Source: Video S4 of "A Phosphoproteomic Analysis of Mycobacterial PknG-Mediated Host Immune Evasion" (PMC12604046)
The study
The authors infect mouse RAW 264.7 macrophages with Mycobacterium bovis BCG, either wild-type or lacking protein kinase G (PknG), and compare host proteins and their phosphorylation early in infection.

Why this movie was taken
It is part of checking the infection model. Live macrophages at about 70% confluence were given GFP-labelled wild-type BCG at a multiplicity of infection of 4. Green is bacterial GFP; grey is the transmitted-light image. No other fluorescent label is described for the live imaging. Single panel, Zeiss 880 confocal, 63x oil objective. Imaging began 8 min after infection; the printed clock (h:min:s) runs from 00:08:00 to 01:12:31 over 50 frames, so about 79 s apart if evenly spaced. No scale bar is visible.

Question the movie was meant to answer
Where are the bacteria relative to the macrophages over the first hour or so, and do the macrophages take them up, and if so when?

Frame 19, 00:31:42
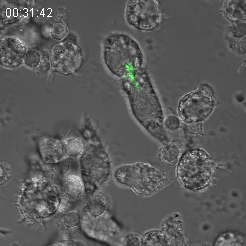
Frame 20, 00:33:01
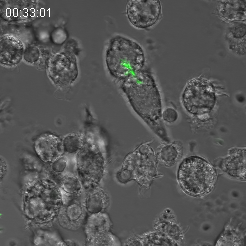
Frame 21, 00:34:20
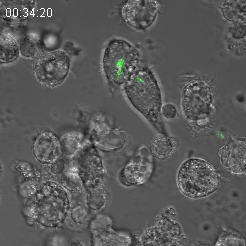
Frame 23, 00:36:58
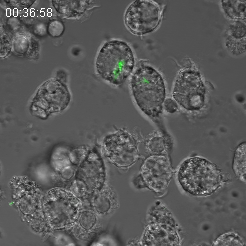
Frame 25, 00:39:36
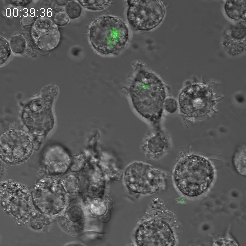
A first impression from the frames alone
Two macrophages divide one BCG clump and each keeps a share. Seen in frames: one continuous GFP band crosses the boundary between the cells at 31:42 and 33:01. At 34:20 there are two pieces with a gap. By 38:17 the cells have parted, and each piece moves with its own cell from then on. Inference: opposing actomyosin pull may tear loosely held mycobacterial aggregates, so a target too long for one cell still enters two. This would disperse clumps and spread infection from a single encounter. The other reading is two separate pieces lying at different depths from the start.

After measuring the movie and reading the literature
Two macrophages split one clump of BCG
In one encounter, a clump of BCG bacteria lying between two macrophages came apart within minutes, with roughly four fifths of the visible signal leaving in one cell and the rest in the other; what separated the pieces is untested.

What cannot be tested comes first. There is one optical slice every 79 s and no membrane, actin or force measurement, so whether the bacteria were physically joined, and whether cellular pulling broke them, are both untested. This is one event.

What is seen is clear. At 26:26-27:45 the bacteria form one compact bundle between an upper and a lower macrophage. Both cells then close on it. Frames 15-19 give one connected region over thresholds 10-30; at 33:01 it is joined only at low thresholds; from 34:20 there are two pieces. The lower cell's side holds 85-100% of the signal at frame 18 but 14-18% after separation, and the centroid moves toward the lower cell and then back by about 10 pixels, while substrate dots stay within one pixel. The cells part, each piece travels with its own cell, and the small piece is detected to the last frame.

The first reader's observation is therefore right. Overlap in depth, drift and a separately acquired bacterium are poor explanations. The tearing interpretation is weaker. The tail that becomes the small piece is already a distinct bright spot at a high threshold from frame 17, and the clump earlier looked like a star with arms, so loosely touching parts may simply have gone with different cells. Total signal rises and falls as the clump tilts through focus, which makes the shares approximate and the apparent lengthening unreliable. A fine process of the upper cell reaches the clump at frames 15-16, so it is not certain that the lower cell caught it first.

No division was found in five other movies viewed on sampled frames. Two touching cells clearly met one clump twice, counting this movie, and it was divided once; in si_005 one cell left with all the visible signal. A bundle in si_008 is ambiguous. Dispersal of clumps and spread of infection are not supported beyond this pair.

The source paper uses the movies as proof of uptake and, in the passages, Figure 1 and supplement consulted, says nothing about sharing. The nearest paper opened shows macrophages passing intracellular Francisella to neighbours on contact while both survive, and cites M. bovis transfer. Macrophages also fold and break hyphae, and phagocytes shuttle spores. Clump studies describe whole clumps in single cells in the passages read. What remains new is division of a fresh mycobacterial aggregate within minutes, as a single example. Fast z-stacks with a membrane dye over many two-cell encounters would decide it.

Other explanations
(a) Touching but separate pieces, or arms of a multi-armed clump, that sorted to different cells without any tearing (about 28%). For: star-shaped clump with arms at frames 1-13 (a check and the movie sheets); tail is a separate spot at threshold 60 from frame 17; cultures contain many small pieces. Against: one connected region at thresholds 10-30 in frames 15-19.
(b) One cell holds everything, the other overlaps in depth (about 3%). Against: after the cells part each has its own signal, to frame 50.
(c) Drift, splice or bleaching (about 1%). Against: dots fixed to 1 px, pieces persist.
(d) Small piece picked up separately (about 3%). Against: no other green body near the lower cell in frames 17-21.
(e) Mechanism variant, overlapping with the best explanation: bacteria first engulfed by the lower cell and then taken by the upper one (about 15%). For: 85-100% of signal lies over the lower cell's side at frame 18. Against: only a frame or two after contact, so the cup is probably open; the boundary is hand-drawn; and a thin process of the upper cell already reaches the clump at frames 15-16, so the lower cell was not clearly first.

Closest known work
Nearest opened: PMC4786427 (passages). J774 macrophages pass Francisella to neighbours on contact, both surviving; its introduction cites Onfelt 2006 for beads and Mycobacterium bovis passing between macrophages (Onfelt not opened). Same: contact, bacteria end in two living cells. Differs: established infection, transfer of intracellular bacteria. Left as new: one fresh mycobacterial aggregate divided between two macrophages within minutes of contact.
PMC8053999 (passages): macrophages fold and sometimes break fungal hyphae; one cell, fungus.
PMC6746390 (passages): neutrophil-to-macrophage shuttling of spores with tethers; different cells, whole spores.
PMC5319838 (passages) and PMC5047892 (passages): mycobacterial clumps inside single macrophages; no sharing in passages read.
PMC3305454 (keyword search only, no match). PMC12043706 (not opened, abstract): many bacteria stimulate merocytophagy.

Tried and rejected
Conservation of total GFP: uninformative, since in-plane signal rises and falls. Band lengthening as evidence of stretch: dropped, confounded by tilt. Extent after frame 20 measures the gap, not stretch. "Lower cell caught it first": weakened, as an upper-cell process is already at the clump at frames 15-16. One of four substrate dots tracked poorly (correlation 0.44-0.6 in all frames but the reference, jump at frame 18); the other three agree on 1 px or less. Myosin pull: no data to test it.

